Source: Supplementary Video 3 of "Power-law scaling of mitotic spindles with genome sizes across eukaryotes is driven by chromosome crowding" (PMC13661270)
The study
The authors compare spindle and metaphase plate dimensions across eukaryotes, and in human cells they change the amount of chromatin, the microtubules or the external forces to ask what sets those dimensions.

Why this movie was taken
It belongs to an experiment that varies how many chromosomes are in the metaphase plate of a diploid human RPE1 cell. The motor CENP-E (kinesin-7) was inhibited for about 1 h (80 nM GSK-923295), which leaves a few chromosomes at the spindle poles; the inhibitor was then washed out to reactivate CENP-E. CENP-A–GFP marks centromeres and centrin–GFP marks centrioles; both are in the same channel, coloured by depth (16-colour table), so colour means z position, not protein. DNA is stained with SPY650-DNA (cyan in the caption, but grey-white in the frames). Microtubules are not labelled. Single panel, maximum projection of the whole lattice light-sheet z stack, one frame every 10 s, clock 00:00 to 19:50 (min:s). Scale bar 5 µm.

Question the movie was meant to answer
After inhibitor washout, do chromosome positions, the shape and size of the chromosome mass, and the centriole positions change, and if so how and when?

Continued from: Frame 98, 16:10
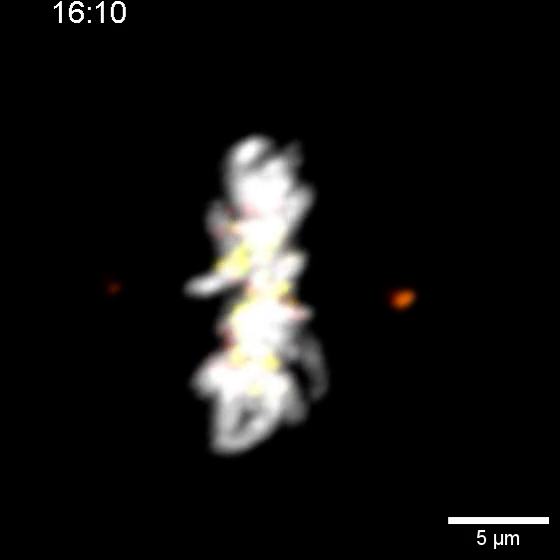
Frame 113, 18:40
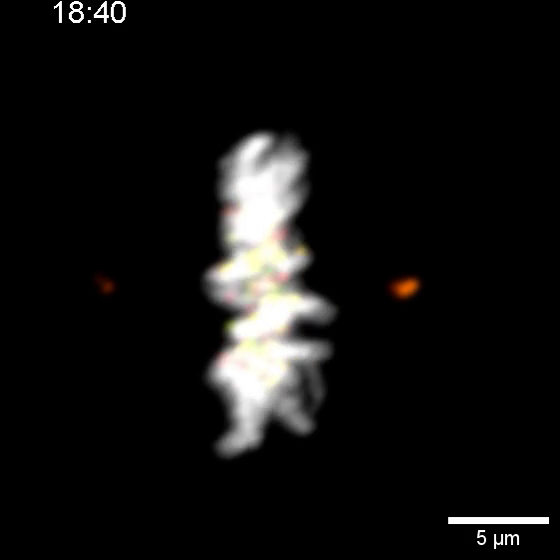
The kinetochores now stay in a band about 4 µm wide at the equator while the chromosome arms keep rearranging, so the plate behaves as a dynamic steady state. The last arm pointing toward the smaller group's pole first reaches slightly further out. It then withdraws by about 1 µm, mostly from 16:40 to 17:20, and stalls. By 18:40 it has shortened a little more but still stands about 1 µm out from the plate's flank, so its incorporation is incomplete. Drag, crowding or weak ejection forces could hold it there. Along the same flank, another chromosome bulges out at 17:50 and is drawn back by 18:40.

Facing the other pole, an arm swings out by about 1 µm after 18:20, next to another that has protruded on and off since 16:40. At one end, the looped arms close together by 17:00, then splay into a V. Arms thus remain mobile while CENP-A stays equatorial.

The probable centrioles stay 14.3–14.7 µm apart. The slight increase at 18:40 is brief, and the fainter pole again shows two spots, so it is not spindle elongation. The plate remains about 16 µm long, and sister centromeres have not segregated.

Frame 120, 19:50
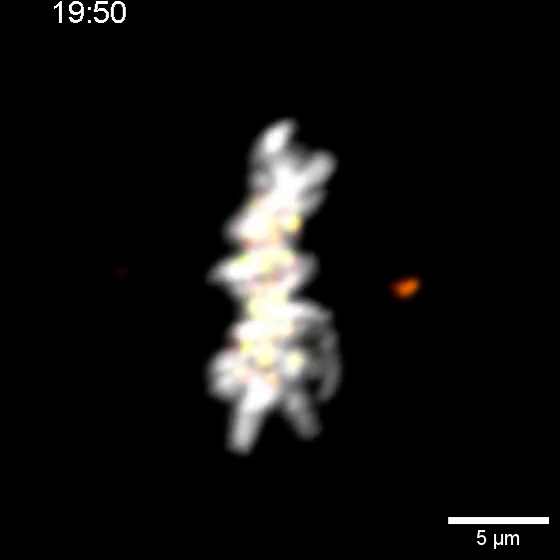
The plate holds all visible chromosomes at the equator while its flanks and ends stay flexible. An outlying CENP-A spot facing the larger group's pole drifts out until 19:00, then withdraws by almost 1 µm, as a bioriented kinetochore would. Most centromeres now form a narrow column, about 3.5 µm wide, that bends with the plate. The arm that had shortened on the opposite flank reaches out again by about 0.5 µm between 18:50 and 19:10 and then draws back, so even the last chromosome's arm is not settled although its centromere is.

At one end, chromatin leans about 1.4 µm toward the larger group's pole, speeding up after 19:40 as its arms splay into a V. Nearer the other end, a protruding arm folds in by 19:20 while a dim one beside it bows outward. Crowding and polar ejection forces probably keep the arms moving.

The smaller group's centriole fades, so its position is less certain. Pole separation returns to about 14.4 µm, the level held since about 11:00 but roughly 1.3 µm above the projected distance at the start. The plate stays near 16 µm long without sister separation. Congression has thus been accompanied by a longer plate and, in projection, a slightly longer spindle, though whether it caused either is not shown.

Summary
Chromosomes congress when kinetochores at their centromeres attach to spindle microtubules and are drawn to the equator. After the same washout in RPE1 cells, CENP-E mainly sped up the start of this journey by favouring end-on attachment, while the later movement ran at the same speed without it (PMC12540835). At 00:00 this cell has a loose central mass and chromosomes at both poles. Chromosomes in that mass shuffle along the spindle axis, reversing as bioriented pairs do. The larger polar group releases chromosomes one by one: the first two move in from about 02:50, others arrive near 06:50, 07:40 and 08:40, the long-armed one by 10:10, and the last two centromeres merge by about 12:10. The smaller group gives up three. One starts in slowly near 03:00–04:10, pauses, and joins the plate by about 08:30; a dim one runs in by 08:40; the last starts around 10:20 and aligns its centromere by 14:30. Centromeres often lead, and CENP-A pairs sometimes stretch, indicating force at kinetochores. By 19:50 all visible chromosomes lie in a flexible plate, with sister centromeres unsegregated.

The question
The movie answers this partly. Chromosome positions clearly change: the polar groups at 00:00 are reduced to three outlying chromosomes at 10:10 and none at 19:50. The central mass becomes a narrower, straighter plate whose projected length, arms included, rises from about 13.2 µm (00:00) to 14 (06:30), 15 (08:40–10:00) and 16 µm (19:50). The probable centrioles also move apart slowly, from about 13.1 µm at the start to 13.6 (04:00–05:00), 14.2 (09:00–10:40) and 14.4 µm from 11:00 on, too slowly to notice within any short interval. Most of both increases falls while polar chromosomes are joining. The pole change needs caution. The faint centriole is hard to identify in the first two minutes, spindle tilt affects a projection, and in an untreated aligned cell from the same study the projected distance drifted by about 0.9 µm (14.4 to 13.4) in 9.5 min. That control's plate stayed at 14–15 µm with no trend, so the plate lengthening stands out more. Spindle width is unmeasured, and one cell without an unwashed control cannot show that CENP-E reactivation caused the changes.

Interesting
The plate lengthens by about a fifth and the pole distance by about a tenth. The column of centromeres also extends, from roughly 7.5 to 8–9 µm, so splaying arms do not explain it all. Incoming chromosomes could widen the spindle more than they lengthen it. I am moderately confident in the plate lengthening, less in the spindle change and its cause. Three-dimensional plate and pole measurements with labelled microtubules, against cells kept in inhibitor, would test this.

Polar chromosomes leave individually, often after long waits. One from the smaller group opens its sister CENP-A spots to about 0.9 µm near 3 µm from its pole, then pauses for about two minutes before finishing. In other work, Mad2 began to fall at polar kinetochores before their fast movement after washout, and nearly all pairs were bioriented about 2.5 µm from the pole (PMC12540835). Departure times may therefore be set by when each kinetochore converts to end-on attachment, though slow drug loss could contribute. Following Mad2 and sister spacing on each chromosome would show whether pauses come before or after conversion.

The last chromosome aligns its centromere by 14:30, yet one arm still reaches out at 16:40, partly withdraws, and extends again at 18:50–19:10. Arm drag, crowding or weak ejection forces could hold it out. Arms also point poleward from the aligned plate of the untreated cell, so this may be ordinary plate behaviour rather than a delay. Congression after washout succeeds without the chromokinesins Kid and KIF4A (PMC12540835), so depleting them and tracking arms, or cutting arms by laser, could separate arm forces from kinetochore forces.

